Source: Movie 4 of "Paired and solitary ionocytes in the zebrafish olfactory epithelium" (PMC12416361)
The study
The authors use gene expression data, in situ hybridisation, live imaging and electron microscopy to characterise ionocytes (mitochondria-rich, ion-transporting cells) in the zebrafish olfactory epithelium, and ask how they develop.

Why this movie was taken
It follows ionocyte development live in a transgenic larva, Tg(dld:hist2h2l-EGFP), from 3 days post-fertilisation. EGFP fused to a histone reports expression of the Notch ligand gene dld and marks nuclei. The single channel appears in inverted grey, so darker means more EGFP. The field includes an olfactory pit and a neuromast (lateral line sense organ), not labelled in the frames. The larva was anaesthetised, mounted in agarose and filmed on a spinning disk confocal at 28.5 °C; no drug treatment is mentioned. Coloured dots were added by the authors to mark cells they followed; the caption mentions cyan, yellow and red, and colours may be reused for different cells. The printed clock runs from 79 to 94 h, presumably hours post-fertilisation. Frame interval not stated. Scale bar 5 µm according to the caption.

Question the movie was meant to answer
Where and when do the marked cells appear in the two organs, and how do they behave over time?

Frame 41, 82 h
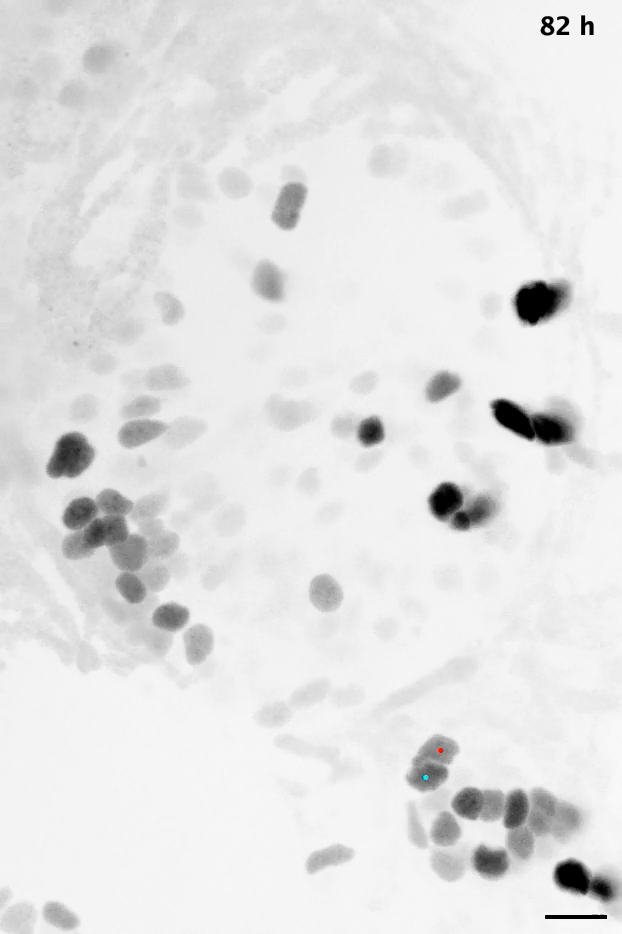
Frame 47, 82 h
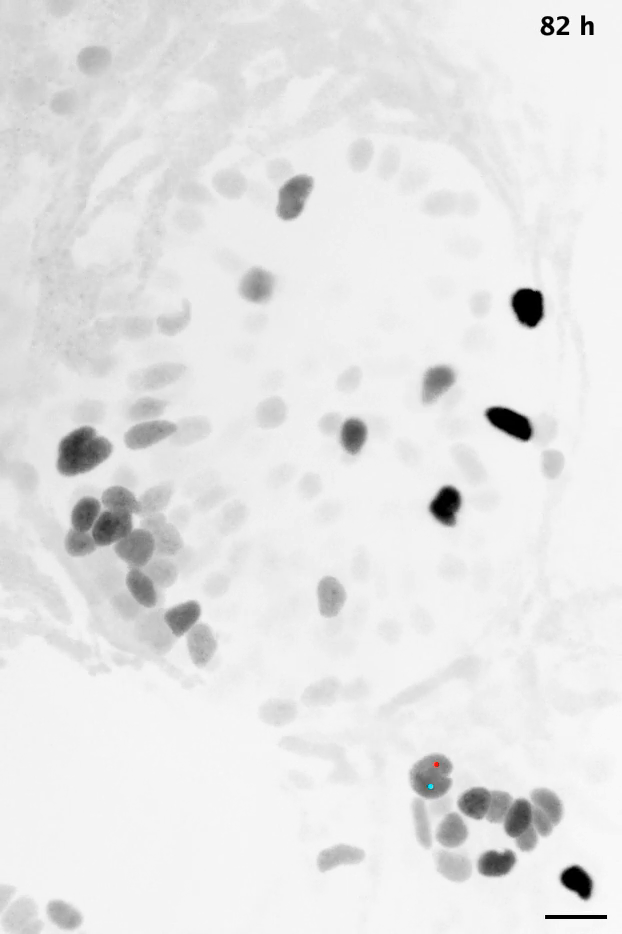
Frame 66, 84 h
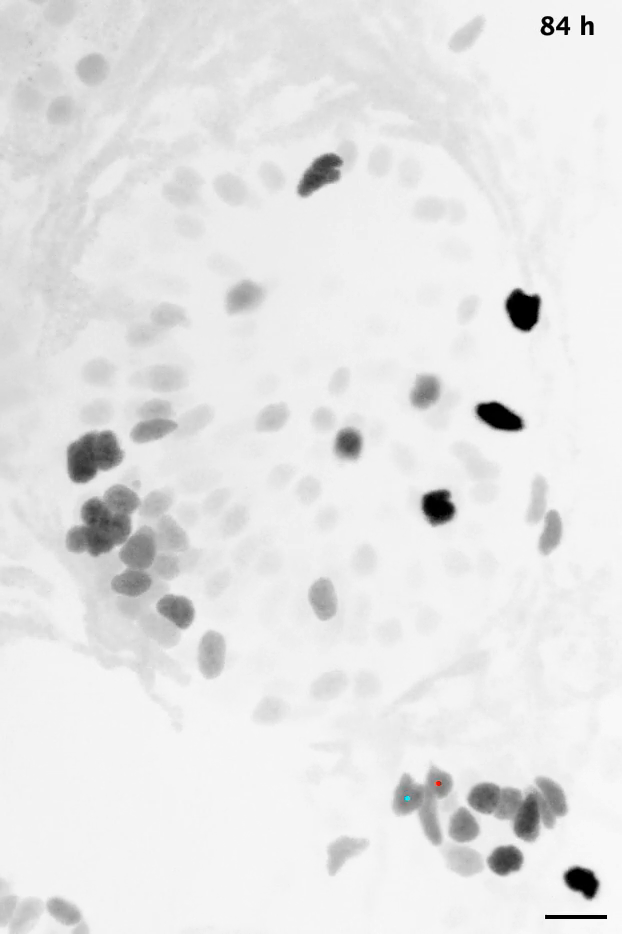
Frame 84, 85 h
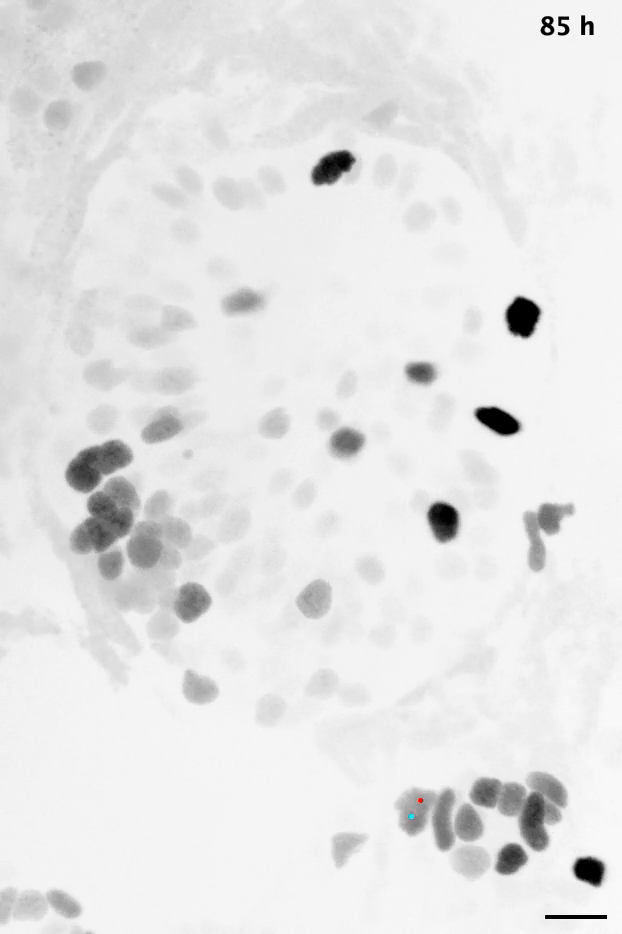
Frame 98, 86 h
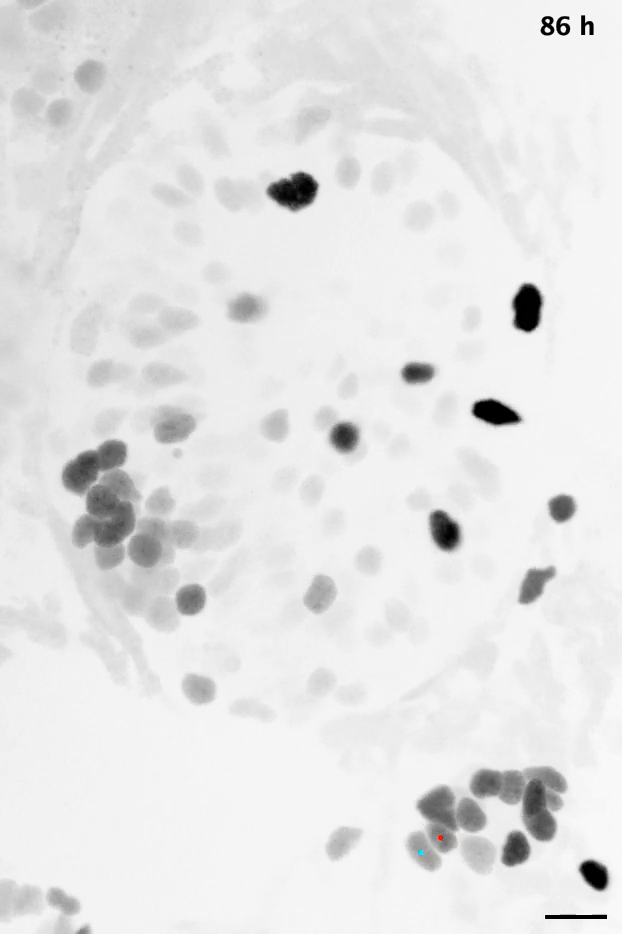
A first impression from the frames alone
A newly labelled precursor makes a round trip and settles against an established intense cell. In the frames, a faint nucleus first shows beside the resident rod (about frames 40-46). It travels along the margin toward the neuromast with a partner and exchanges places with it (about frame 84). It then turns back (about frames 124-136) and parks beside the same rod. From about frame 164 the two nuclei touch or overlap, and the rod becomes shorter and bent. The stop is stable to the end, about 4-5 h. Inference: the new cell may dock on a mature cell of its own type and form a two-cell unit after leaving its first partner. In fish skin, ionocytes can form multicellular complexes with neighbouring cells. The background does not describe such docking in the nose.

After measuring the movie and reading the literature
Paired new cells part; one returns to neighbour
In one filmed zebrafish larva, two newly glowing cells at the rim of the nose appeared together, squeezed past each other and separated, and one came back to lie against an already bright neighbour until the film ended; whether those two cells joined was not tested.

The tests that would show docking could not be run: there is no depth, membrane or cell-type information. What follows is one event in one larva.

The migration is real. Two faint nuclei come up against the outer end of a long bright rim nucleus at about frames 32-38 and move along the margin together. At frames 83-86 they squeeze past each other, nuclei drawn into tails and a dumb-bell, and part. The darker one, A, drifts back and at frames 126-134 moves quickly to the rod. At a fixed threshold the two outlines are merged in 22 of 22 sampled frames from 156 to 198, about 3 h, and then the film ends. The trip is only one to two rod lengths.

Two parts of the first reading fail. The rod did not shorten or bend on contact; it fell from 52 to about 46 px hours earlier. And A does not move with the rod after contact, though that test is weak.

The evidence on joining is mixed. Against a special union, the partner B also lay against the rod, as closely as its halo lets me measure, until frame 56, and was gone by 58. For it, A closed its gap stepwise and stayed. Movie 5 gives no repeat: one newcomer came within 3-10 px of a bright resident but never merged with it, and ended 11-12 px away. The line between A and the rod disappears in many late frames, so overlap at different depths remains possible.

Among three pit pairs followed, only A and B separate. Both dotted pairs end unequal in brightness, like neuromast pairs, whose daughters become reporter-high and reporter-low. A and B start unequal, but from frame 86 to 146 their ratio is 0.86-1.16. This hints at a different fate. I first favoured the solitary NCC-like class, but that depends on this rim being lateral, and Fig. 2B with movie 3 leaves open that it is medial.

The paper says pairs appear at the edge, brighten and differentiate, and its electron microscopy shows grouped and adjacent ionocytes. The end state is therefore known; the separation and return are undescribed there, and my searches found no other account. Ordinary packing at a shared rim is most likely; docking is a minority reading.

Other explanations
(1) Specific docking into a two-cell unit (about 25%). For: directed return, progressive closing, merged outlines in 22 of 22 sampled frames; ionocyte complexes and touching rim ionocytes exist in the paper's EM (Figs 7L-S, 8J). Against: single event, no marker, end not filmed, no coupled motion, no change in the rod, 0 of 1 repeat.
(2) Different depths, contact only in projection (about 15%, raised after checking). For: the pale boundary is lost in many frames, mostly from 179; no z-data. Against: the centroid distance stays about 26-31 px, so neither nucleus passes over the other.
(3) A is not an ionocyte (about 5%). For: no marker, not dotted by the authors. Against: it brightens and sits at the rim like the bright residents.
Identity swap at frame 84: not supported; all frames 78-89 were viewed and the two differ in brightness.
Cell type: solitary NCC-like cells were my first suggestion, from rim position. This is weak. Fig. 2B and movie 3 show neuromasts between the two pits; if the neuromast here is one of those, this rim may be medial, whereas NCC-like cells are lateral. Orientation is not stated.

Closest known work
Nearest opened: PMC12416361 (source). Same tissue and movie; reports pairs appearing at the edge, and EM of ionocyte complexes and adjacent rim ionocytes. What is left as new: a live sequence of one co-appearing pair separating and one member settling beside an older bright cell.
PMC11528218 (opened at keyword passages): neuromast ionocytes, same reporter. One precursor divides, the pair invades, and one daughter becomes reporter-high and the other low; mature skin ionocytes were not motile. Same: young motile pairs. Differs: another organ; there the pair stays as a pair, while A and B separate. Early inequality of A and B resembles it; later near-equality does not.
PMC5550910 (abstract only): ionocytes with accessory cells; the abstract gives no live assembly.
Peloggia et al. 2021, cited by both opened papers, was not found by search and not read.

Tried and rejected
Rod reshaped by contact: rejected, shortening came first. Coupled motion: not found, weak test. Rod lengths at frames 182-190: discarded, watershed failed. Identity swap at 84: not supported. B docking on another bright resident: not seen; it ends long and thin beside a pale nucleus. Movie 5 newcomer as a second docking: not supported, and equally not a touch-and-leave control, because it never merged. My earlier statements that a pale boundary usually persists, that the movie 5 bright doublet is resolved throughout, and that A and B were nearly equal all along: withdrawn after a check. B's closeness to the rod before frame 42 cannot be told from the rod's halo. A and B as daughters of one division: no division seen.

